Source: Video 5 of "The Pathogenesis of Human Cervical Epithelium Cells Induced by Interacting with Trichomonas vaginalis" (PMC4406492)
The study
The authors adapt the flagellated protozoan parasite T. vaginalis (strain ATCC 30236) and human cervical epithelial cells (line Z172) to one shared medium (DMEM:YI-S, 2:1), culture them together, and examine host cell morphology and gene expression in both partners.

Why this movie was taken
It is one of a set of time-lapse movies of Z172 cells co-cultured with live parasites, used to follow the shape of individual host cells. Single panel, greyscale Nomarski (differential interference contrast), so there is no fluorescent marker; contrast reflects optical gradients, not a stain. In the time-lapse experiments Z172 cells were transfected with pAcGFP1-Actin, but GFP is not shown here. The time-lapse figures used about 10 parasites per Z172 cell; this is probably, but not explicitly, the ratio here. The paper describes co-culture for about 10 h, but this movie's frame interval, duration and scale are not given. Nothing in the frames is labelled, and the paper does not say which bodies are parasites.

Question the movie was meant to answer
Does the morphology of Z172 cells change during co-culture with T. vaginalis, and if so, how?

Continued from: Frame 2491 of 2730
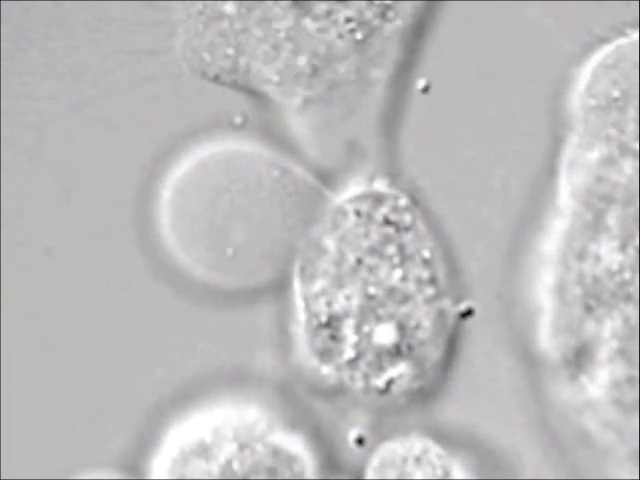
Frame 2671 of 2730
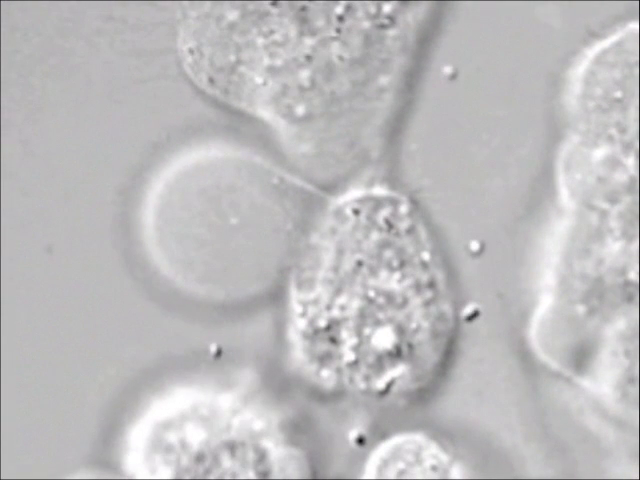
Membrane injury is now most dynamic in the rounded lower-left cell, and this time a parasite is close by. Near midway, a thick, vacuolated body with filaments at one end, probably flagella, settles on this cell, lifts, presses in between it and the central Z172 cell, then is gone. Next, a broad, clear, smooth-edged veil lifts around the rounded cell's granular core and tapers toward the central cell's lower end. It gives way to two or three rounded clear bulges, then to smaller lobes at other parts of the margin, which smooth by the end. Repeated bulging at shifting sites after the parasite has gone fits host blebs that rise and retract better than a parasite flattened over the cell. The sequence suggests that contact triggered it, but does not prove it.

The central cell's bleb spreads outward by about another tenth but grows no taller, perhaps as pressure and membrane tension balance. In the paired actin-GFP movie the cell and bleb are almost dark by the end, with a remnant near the upper cell, which is still labelled. The central cell has probably lost its soluble contents through a leaky membrane, so it now looks like a lysed cell that keeps its outline and granules. The right-hand neighbour gains smooth, organelle-poor lobes, strengthening the early-blebbing reading. The upper cell stays spread, its web fuller and its edge smoother, so injury remains uneven.

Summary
Z172 epithelial cells stay flat by balancing actomyosin tension against adhesions, and living with probable T. vaginalis accompanies loss of that balance and then of the membrane barrier. From frames 79 to 361, parasites land, change shape and leave; the central cell stays broad even where prolonged attachment ends. By frame 367, after a skip in the recording, a gap separates it from its right-hand neighbour. Contact largely re-forms by 481 to 607, then fails again by 703 as the cell compacts around a dense actin patch seen in the paired actin-GFP movie. The gap keeps widening to 871 after parasites leave it, so contraction against weakened adhesion explains it better than prying. By 1195 the cell is a tethered spindle; vesicles crowd it by 1513 while its actin patch disperses, and it shortens into an ovoid by 1843. A clear bleb starts at about 1856, pauses, then enlarges from about 2020 without retracting. Label is lost from cell and bleb by 2671 while the upper cell keeps much of its own, so the central cell has probably lysed by leakage, although its granules and outline remain. Frame intervals are unknown and the recording breaks near 363 and 1518, so true rates cannot be read.

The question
Yes, host morphology changes. The central Z172 cell goes from flat and joined (79, 361) to compact and separating (703), then a vesicle-filled spindle (1513), then a rounded, leaking body with a giant bleb (2671), which fits the "Cytolysis" title that opens the movie. The right-hand neighbour also separates, vacuolates and becomes lobed, and the lower-left cell rounds up and blebs; the upper cell remains spread, so the response is uneven. Companion movies from the same study show other fates, one with many small blebs and one with large vacuoles in cells that partly round up. The movie answers clearly that shape changes and how, but only partly whether parasites cause it. It has no parasite-free control, and the paired actin-GFP movie labels only some host cells. Parasites touch the cells briefly near 891, 1421 and 2581 but are sparse during the later change, so secreted factors, delayed damage, medium stress, light damage or bacteria remain possible.

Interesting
1. The central cell's contact with its neighbour reopens after largely re-forming (367, 481, 703). Its own actin margin barely advances by 481 and only later spreads (by 607), so the unlabelled neighbour or packed parasites did much of the first closing. The sequence is fairly certain, its cause is not. Image labelled E-cadherin and myosin in all cells with protease or myosin inhibitors.

2. The central cell's fluorescence relative to the upper cell falls from about 0.96 at 871 to 0.64 by 1513, as vesicles crowd it, and to 0.44 by 2167 and 0.08 by 2666. Actin loss therefore begins well before the bleb, and leakage through the membrane probably finishes it. The decline is measured; separating leakage from protein breakdown or bleaching needs a membrane-impermeant dye, LysoTracker and a second cytosolic label, with parasite-free and conditioned-medium controls.

3. A few bodies that are probably parasites are intensely fluorescent (366, 706 to 721, about 2036) while most are dark. They may hold ingested host actin-GFP, as related T. gallinae takes up host fragments (PMC10459183), or they may be autofluorescent. The brightness is certain, the uptake is a guess. Image parasites alone in the same channel, and label host membranes before co-culture.

